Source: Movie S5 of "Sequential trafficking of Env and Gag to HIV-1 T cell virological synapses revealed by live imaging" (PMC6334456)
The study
The authors built an HIV-1 clone whose envelope protein Env carries superfolder GFP in place of its V1V2 domain, and used it with fluorescent Gag, the viral structural protein, to film infected (donor) T cells meeting uninfected (target) T cells. The contact between them is called a virological synapse.

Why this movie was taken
It follows one donor cell during contact with a target cell. Donors are Jurkat T cells co-transfected with Env-isfGFP-∆V1V2 and HIV Gag-iCherry (which also supplies wild-type Env); targets are primary human CD4 T cells, with no fluorescent label described here. Four panels: Env (green, top left), Gag (red, top right), RLT (bottom left, false-colour intensity view of Env) and phase contrast (bottom right, all cells). Widefield microscope, one image every 3 min, imaging begun about 0.5 h after mixing the cells; sharpest focal planes shown. The movie pauses on one frame, and a white arrowhead marks a contact site chosen by the authors. Scale bar 5 µm. No clock is visible in the frames supplied.

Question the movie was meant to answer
Where are Env and Gag in the donor cell during contact with a target cell, and does either distribution change over time?

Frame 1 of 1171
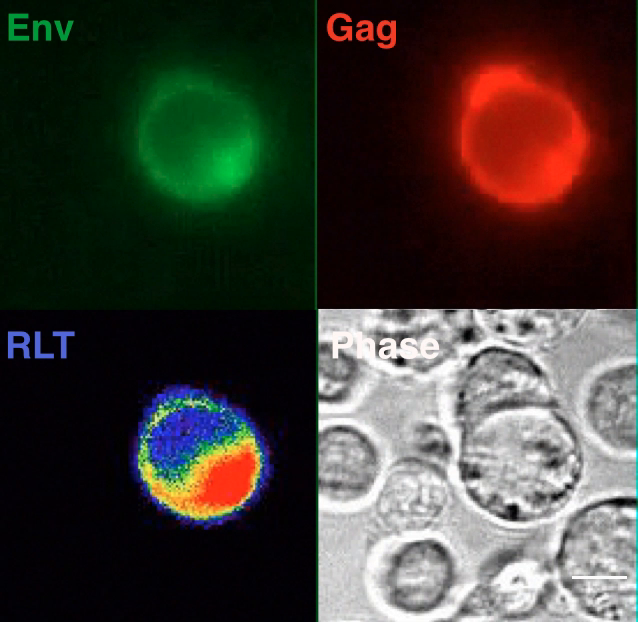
The donor is a Jurkat T cell making HIV-1 proteins, surrounded by cells that include possible primary CD4 T-cell targets. Env is a membrane glycoprotein: it is made in the ER, passes through the Golgi, reaches the surface and is rapidly endocytosed, so much of it is normally intracellular. Gag is made in the cytosol and assembles particles at the inner plasma membrane. In other work, Env binding to CD4 on a target starts a virological synapse, where Gag and Env gather and virus passes across. The movie asks whether either protein redistributes during contact.

At this point the donor is already polarised for Env. Env is concentrated on one side of the cell, probably in a juxtanuclear Golgi or recycling compartment, with a thin, weaker rim that could be plasma membrane or perinuclear ER. Gag is more evenly spread through the periphery around a dimmer centre, probably the nucleus, with an extra-bright crescent on the side roughly opposite the Env pool. Phase contrast shows a cap-like body pressed against that Gag-rich side. It may be a target or a lobe of the donor, because Gag signal overlaps part of it. One frame cannot show whether this Gag crescent is a synapse or simply thicker cytoplasm.

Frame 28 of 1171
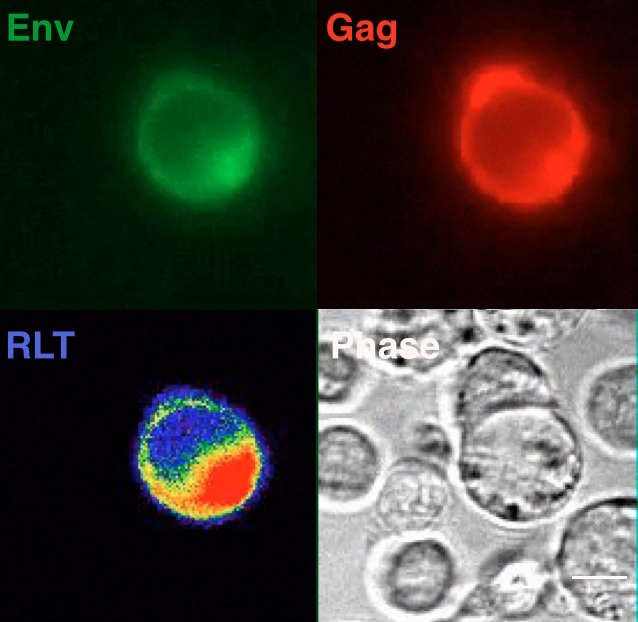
Neither the donor nor its neighbours visibly changed: Env stays pooled on one side of the cell, and Gag keeps its peripheral distribution with the extra-bright crescent beneath the cap-like body. This probably isn't evidence of a stable contact. Even the granules and outlines of every cell in phase contrast are unchanged, whereas live T cells usually shift their organelles and ruffle their edges within the 3 min between images, so these frames most likely show a single recorded time point held on screen. The interval therefore cannot tell us whether the Env pool is anchored or the Gag crescent is persistent, and the identity of the cap-like body remains open.

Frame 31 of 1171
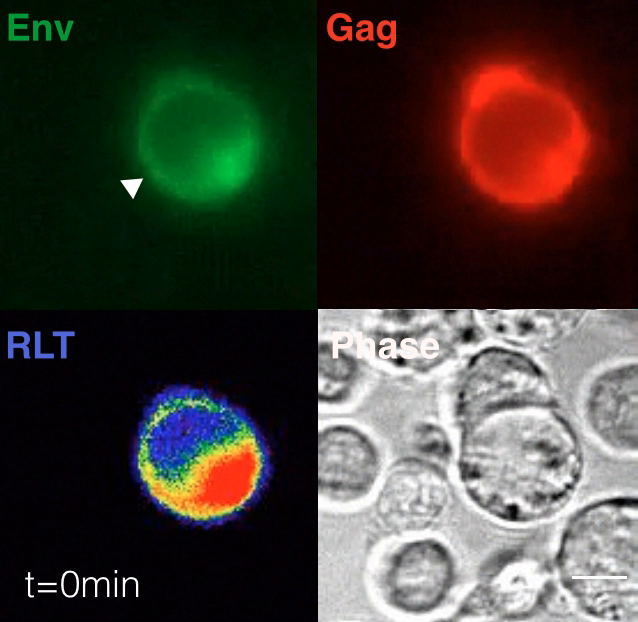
The donor has not visibly changed. The same recorded moment is still on screen, now marked t=0 min, which supports the earlier reading of a pause. The new information is the authors' contact site: the arrowhead marks a stretch of donor edge facing a smaller, pale, round neighbour, the likeliest target there, though it carries no label to prove it and the two membranes are not clearly seen to touch. The focus on the cap-like body as the possible target now looks misplaced, because the Gag crescent lies beside that body, away from the marked site.

At this starting point neither viral protein forms a distinct patch at the marked edge. Env is intermediate there, where a weaker band trails from the main pool farther round the cell, and Gag is no brighter than along the neighbouring rim. This is the baseline: if a synapse matures, Env, Gag or both might gather here, probably by directed trafficking of Env and local assembly of Gag.

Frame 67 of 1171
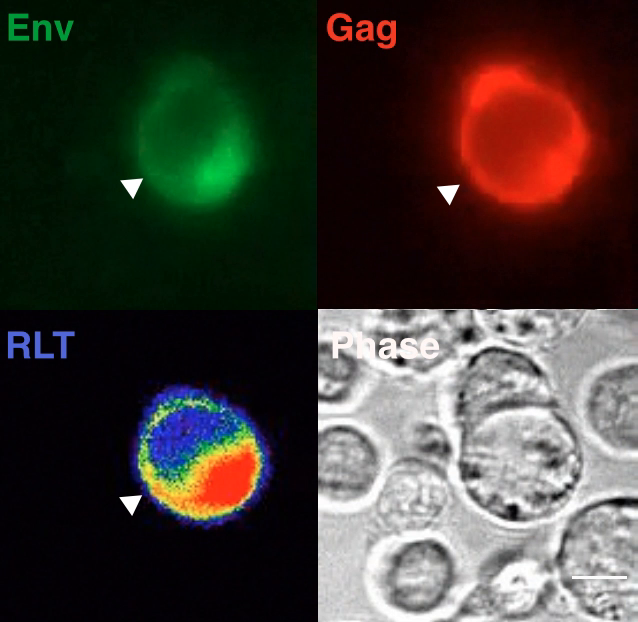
The donor's Env compartment has changed shape while staying away from the marked contact. The pool, a rounded patch before, is now longer and follows the cell edge, with its brightest part shifted slightly toward the side where the target lies. The donor's Env outline is also narrower, and the fine rim is fainter. At the arrowhead Env has not gathered and may be weaker than before, so this is not yet synaptic accumulation. The Golgi or recycling membranes may have been repositioned, but rotation or reshaping of the whole cell, or a different focal plane, could look the same.

Gag, phase contrast and even the RLT view of Env are still identical to t=0, so the Env panel has probably moved on alone. The unchanged Gag therefore doesn't show that Gag stayed put while Env moved, and the target's contact at this moment cannot be checked.

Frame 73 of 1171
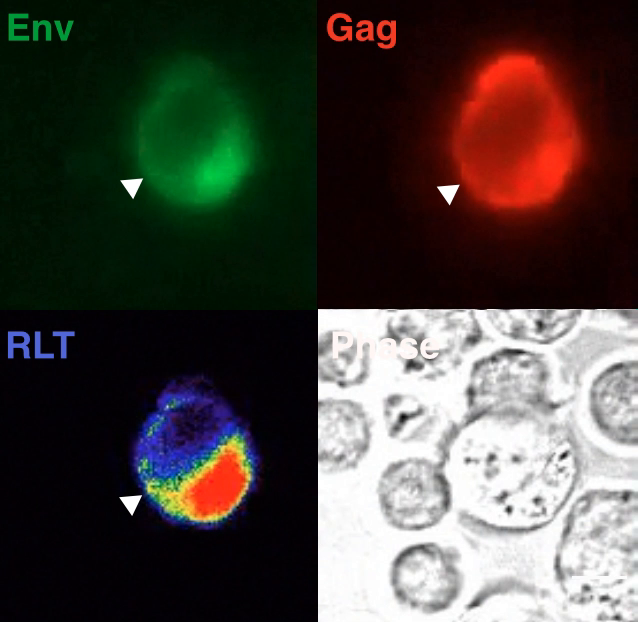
The donor has now closed up against its probable target, but neither viral protein has gathered at the marked contact. In phase contrast the small round neighbour is sharper and its edge meets the donor's beside the arrowhead, though a change of focus contributes to that. RLT shows Env still pooled on the far side, with a weaker, narrower band that still runs continuously from the pool to the donor edge at the arrowhead. This fits an Env-rich Golgi or recycling compartment not yet oriented toward the target. Env at the contact is slightly lower than at t=0, but so is the donor's total Env signal, so this needn't mean local loss.

Gag has changed with the cell's shape: its outline is now pear-shaped, and a brighter zone overlaps the Env side, probably thicker cytoplasm beside the nucleus rather than assembly. Gag and faint Env both extend into the cap-like body, so either that body is a donor lobe or it is another cell overlapped by a Gag-rich part of the donor; the image doesn't decide between them.

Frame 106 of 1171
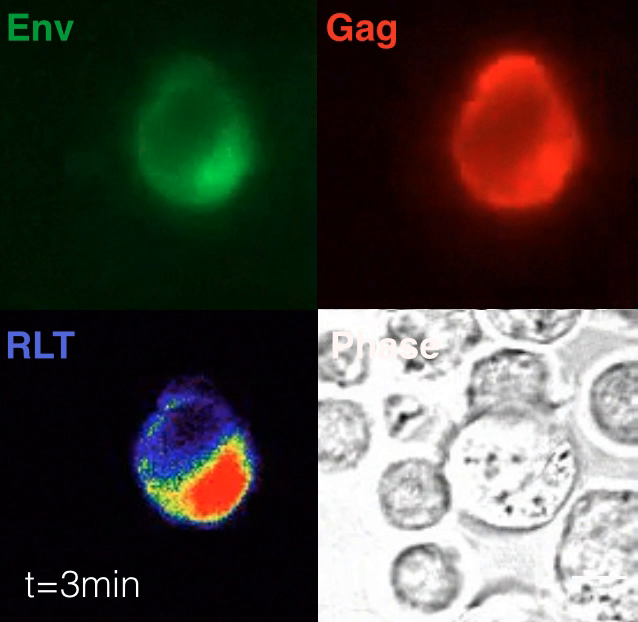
The donor and its target have not visibly changed: the same recorded moment is held on screen, now marked t=3 min. That label puts the donor's reshaping, the altered Env pool and the close approach to the target within one 3 min interval. In other work, newly made Env is still folding in the ER 15-30 min after synthesis (PMC5577925), so the pool's new form must come from Env already present, through moved membranes, whole-cell rotation or focus, rather than fresh synthesis.

The weaker Env band still runs from the main pool and tapers to the donor edge where the arrowhead stood. It could be part of the Golgi or recycling system extending toward the target, or Env near the surface, and widefield blur cannot separate these. Neither Env nor Gag is concentrated at the contact, so a mature synapse is not evident at 3 min.

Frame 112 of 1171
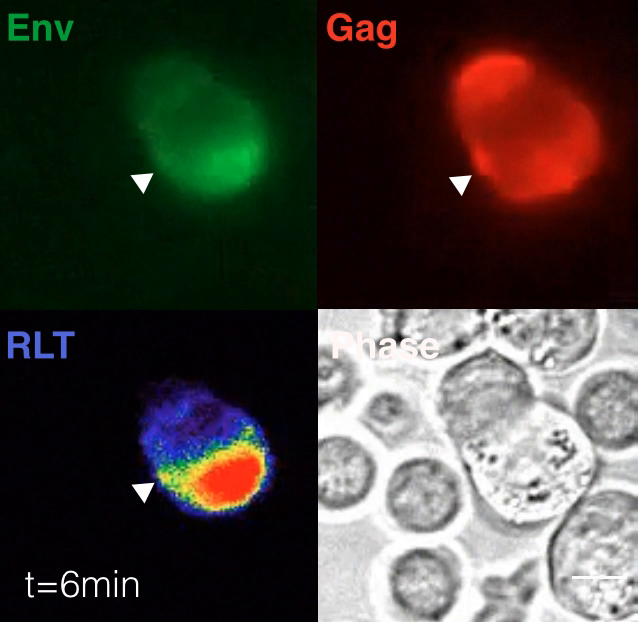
The donor now shows its first hint of a synaptic patch. At 6 min, Gag forms a short bright streak on the edge facing the probable target, beside the arrowhead, about 40% brighter than the rim on either side, where at 3 min there was at most a faint rise. RLT shows a small spot of intermediate Env nearby, at the tip of the band from the main pool. Env there is no brighter than at 3 min; the spot stands out because the neighbouring rim has dimmed, so fresh Env delivery isn't shown. Early Gag assembly beside Env already in place would look like this, but so would a fold of membrane turned edge-on. The contact itself looks narrow: a bright phase halo separates much of the two outlines, so a broad, tight junction has not formed.

Most Env remains in the far-side pool. The cap-like body's Gag and the pool have swung in the same rotational sense, so whole-cell turning probably explains much of the pool's displacement, without transport toward the target. The body's strong Gag could mean a donor lobe, perhaps a uropod, where Gag accumulates in other polarised T cells (PMC2965768), or a Gag-rich part of the donor overlapping another cell.

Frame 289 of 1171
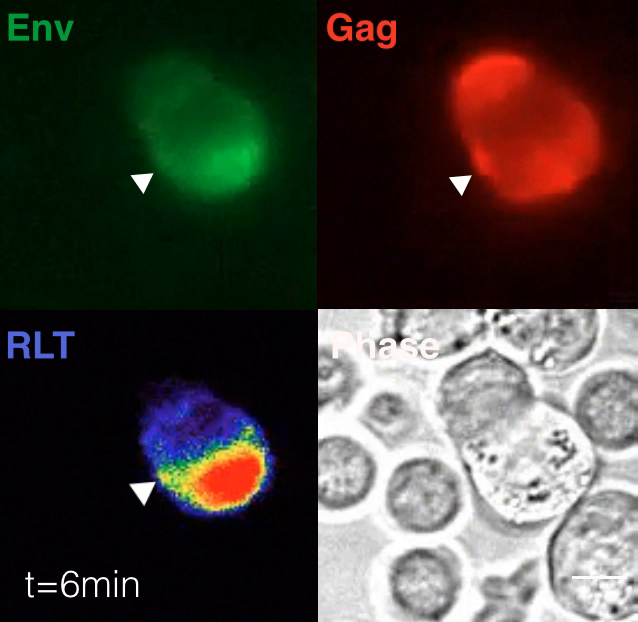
The donor and its target did not visibly change: the movie is paused on the 6 min time point, and only the arrowhead in RLT is redrawn. This long hold is probably the authors' deliberate pause.

The pause suggests the authors consider this contact informative, but the steady Gag streak and small Env spot in a held image do not show that either persists. In other work, Gag assembly sites recruit Env through its cytoplasmic tail (PMC3585150), and CD4 on the target binds Env from outside. Yet at established synapses Gag was largely immobile while Env kept exchanging with internal compartments (PMC8781834), so a real synapse could keep its Gag patch while its Env signal comes and goes. If so, the Gag patch should stay with the target-facing membrane even when the donor turns; a membrane fold would more likely vanish or move with the donor's shape.

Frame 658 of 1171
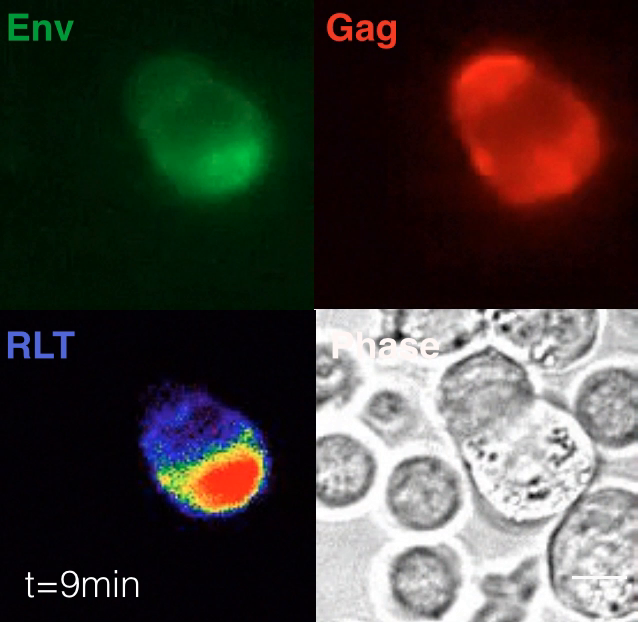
The donor and its target did not visibly change. The label now reads 9 min, but Gag, Env, RLT and phase contrast all still show the 6 min moment: the Gag patch faces the probable target at the same stretch of edge, the Env spot stays at the band's tip, and every granule and cell outline is the same. The slight softening of the Env pool and of Gag's outline comes from the video encoding, so it isn't Env dispersing or Gag becoming more compact.

The Gag patch is therefore still a single observation, and nothing here says whether it lasts 3 min, as local assembly at the inner membrane should, or was a passing fold. Env's main store remains on the far side, and the contact cannot yet be judged to have tightened or loosened.

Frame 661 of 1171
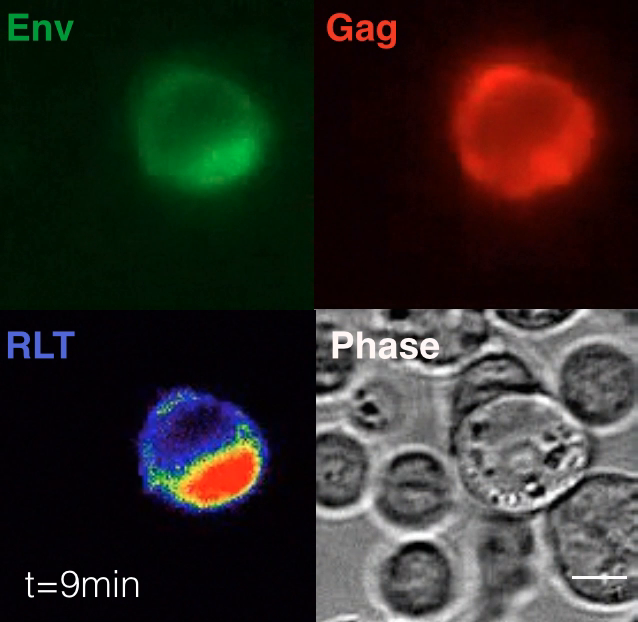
The donor keeps a fainter Gag spot on the edge facing the probable target. At 9 min it lies on the same stretch of membrane as the 6 min streak and stands about 30% above the rim beside it, compared with 40-50% before. Lasting for 3 min in one place while the donor changes shape favours some local Gag assembly over a passing fold, but the patch is weakening rather than growing. Phase contrast shows a rounder donor and different contrast in every cell, so the focal plane has shifted and could account for the dimming. Elsewhere Gag forms a smooth rim around the dim, probably nuclear, region, brightest beside the Env pool and near the cap-like body.

The probable target remains close, without a broad junction. Env stays in its far-side pool, while the band toward the contact is weaker in RLT, giving no sign of bulk delivery to the target.

Gag now extends less into the cap-like body, and a sharp boundary separates it from the donor, which fits an overlapping cell at least as well as a donor lobe.

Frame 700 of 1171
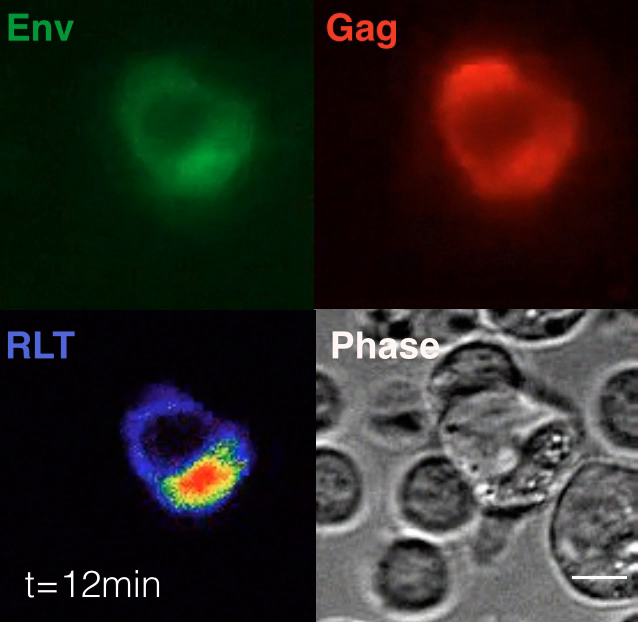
The donor and its probable target have come together, with the target roughly 2 µm nearer and its round edge now flush against the donor, without the bright gap seen earlier. Cell movement has also brought the contact close to the Env pool's near edge. The pool keeps much the same place within the donor, so this isn't clear evidence of Env transport toward the target. Gag's faint spot on this side has sunk back into the rim just as the cells meet, Env forms no patch there, and the Env band that led to the contact is hardly visible in RLT. So this Gag patch was not building up with contact, unless the change of focus hides it.

The donor has become pear-shaped, and its organelles are easier to place: dark granules crowd the cytoplasm over the Env pool, beside a smooth, Env- and Gag-poor region that is probably the nucleus. That supports a juxtanuclear Golgi or endosomal store. The pool is smaller and weaker in RLT, probably from focus or bleaching, though dispersal of its membranes is possible.

Gag is again brightest over the cap-like body, with faint Env; a donor lobe and an overlapping cell both remain possible.

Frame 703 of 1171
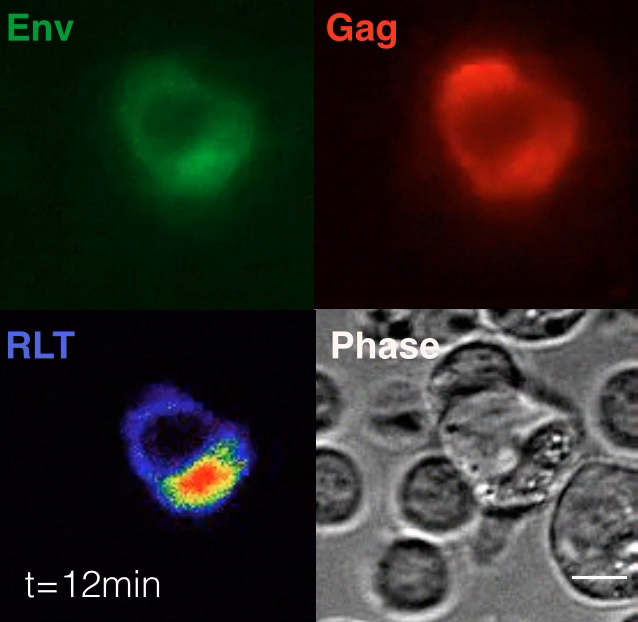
The donor and its probable target did not visibly change: Env, Gag and the granules in phase contrast all match the previous frame, so the 12 min time point is still on screen. The flush contact and the missing Env or Gag patch are therefore still a single observation, and neither can yet be called stable.

The timing does limit how the contact formed. The cells closed about 2 µm between the 9 and 12 min images, less than 1 µm per minute on average. Crawling T cells often cover several micrometres per minute, so slow target movement or the donor's change of shape could account for it. In other work, adhesion between LFA-1 and ICAM-1, together with Env binding CD4, holds such contacts together, but none of these interactions is shown here. If this contact is adhesive, the target should stay flush when the donor next reshapes.

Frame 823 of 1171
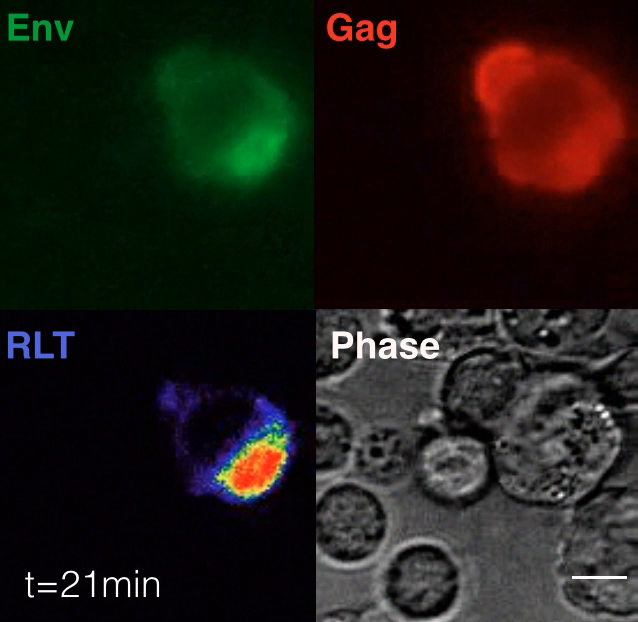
The donor keeps its Env store intact and turns it away from the probable target. At 12 min the pool lay about 4 µm from the contact; by 18 min it hugged the opposite edge, more than 9 µm away, and at 21 min it has swung partly back but is still about 8 µm away. The dark granules shift with it, so the Golgi-endosomal region probably moves as a unit, and this isn't delivery of Env to the contact. No Gag patch forms there either.

The contact could be adhesive: the target stays beside the donor as the donor elongates at 15 min and rounds up at 18 min, and between 18 and 21 min both shift about 3 µm the same way. One bystander barely moves, but other neighbours also shift by several micrometres in that interval, so shared drift isn't excluded, and the target's identity across the gap and focus change remains uncertain.

The cap-like body now looks like a separate round cell. Gag covers only part of it, so a Gag-rich donor protrusion probably overlaps it. That could be a second contact or a uropod, but it carries little Env.

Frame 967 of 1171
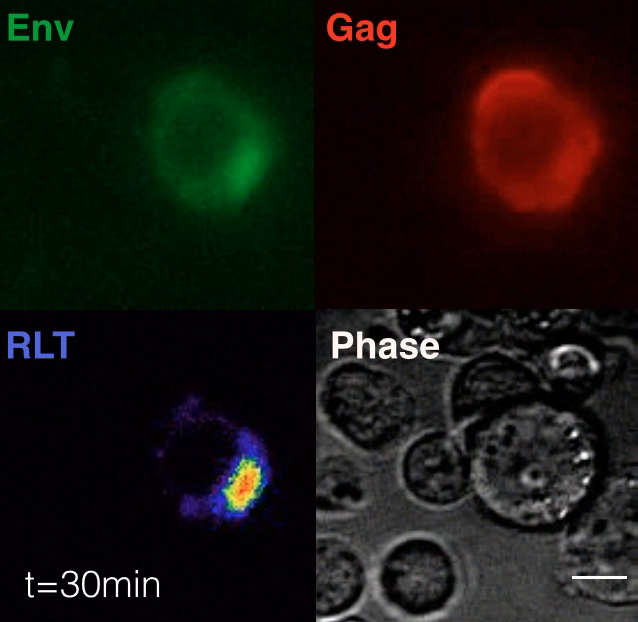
The donor keeps its Env store facing away from the target, even though the two cells stay together for these 9 min. The cell taken to be the target is flush against the donor at 24 min, sits about 3 µm farther round its edge at 27 min, and is back by 30 min, while a nearby bystander barely moves. That fits adhesion that holds but lets the target slide or roll, rather than a locked junction, though other neighbours also drift by a few micrometres. The store weakens and partly recovers, as focus shifts would cause, so it isn't evidence that Env was released. At the target-facing edge RLT shows only specks, but the Env panel still shows a faint, even rim at about a third of the store's brightness, so low Env there is real but not absent; part of it may be blur. Gag forms no patch.

Gag's steadiest enrichment is instead the crescent beside the other round cell. The protrusion there has flattened into a rounder donor, yet Gag remains bright and Env sparse. This could be Gag assembly at a second contact, a uropod remnant, or thicker overlapping cytoplasm.

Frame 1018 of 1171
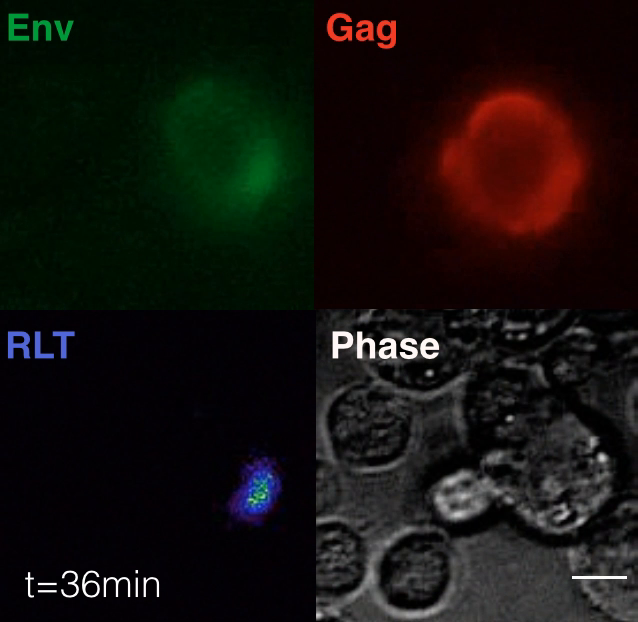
The donor keeps its main Env store on the side opposite the target while the contact changes shape. At 33 min phase contrast shows a granular lobe of the donor meeting the target, which looks smaller, brighter and elongated and has slid about 2 µm round the donor. Gag's outline at 33 min is still rounded and already encloses this lobe, so it isn't clearly a new protrusion. A bystander close by keeps its look, so focus alone may not explain the target's change; the target may have lifted or contracted, but death isn't established.

Gag alone has advanced to 36 min: the donor has moved roughly 3 µm toward the target's side, and a Gag-containing bulge now stands out there. At 33 min Gag was dim along that edge, so local assembly is possible, but cytoplasmic Gag in a fold or bulge that came into focus is as likely, and without a matching phase image the bulge can't be tied to the lobe or the target.

Env and phase still match 33 min, so they cannot show whether Env joins this bulge. The store's lower RLT signal at 33 min came with a similar loss of Gag, which suggests defocus or bleaching rather than delivery. The Gag crescent beside the other round cell persists.

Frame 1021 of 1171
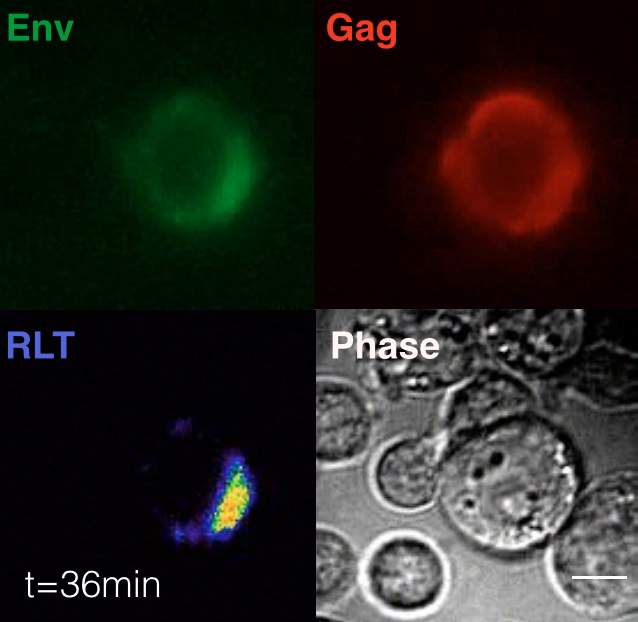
The donor and target stay joined at 36 min: now that every channel has reached this time point, the target is round and flush against the donor after the donor has shifted about 3 µm and the target about 5 µm the same way. Its small, bright, elongated look at 33 min was therefore probably lifting, brief reshaping or focus rather than decline, if this is the same cell.

The donor is now round in phase contrast, but its Gag bulges slightly where the target abuts, with a small bright spot in the bulge, and a faint RLT speck and Env haze sit beside it. This could be modest Gag assembly with a little Env at the contact, but a membrane fold or thicker cortex would look similar.

Env's main store remains about 10 µm away, across the smooth, probably nuclear region and beside the bright granules. Its strong recovery in RLT since 33 min makes Env release unlikely to explain that dip, and favours focus; a slower loss of both signals by about half since t=0 fits bleaching. The Gag crescent beside the other round cell persists, with only a faint Env speck nearby.

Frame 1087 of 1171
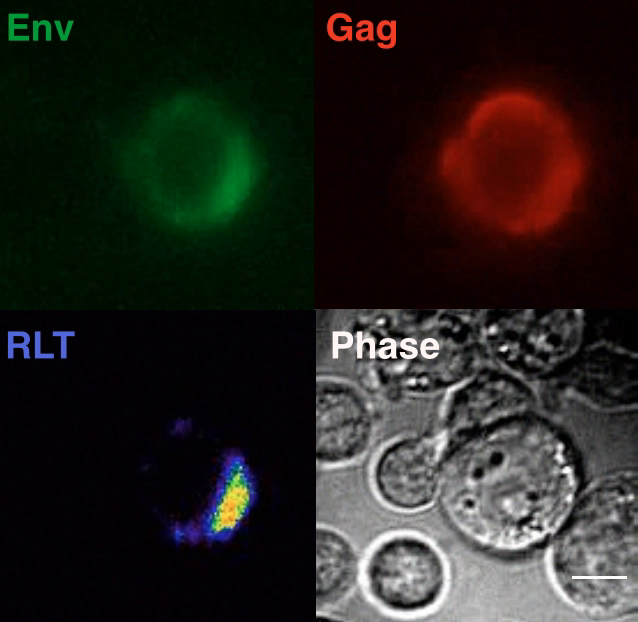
The donor and target did not visibly change: every channel still shows the 36 min time point and only the time label has gone, so the movie is probably holding its last image. The Gag bulge and faint Env speck at the target-facing edge therefore remain a single observation, and their persistence cannot be tested.

Across the 36 min, the donor's Env stayed mostly in one store that shifted and turned with the cell, without a lasting move to the contact. Gag stayed mainly around the periphery, brightest for much of the time beside the other round cell. That argues against bulk Env recruitment here, but not against a working contact. In other work, HIV-1 particles carry only about a dozen Env trimers, so enough surface Env to bind CD4 could be lost in widefield blur. No transfer of Gag or Env into the target is evident.

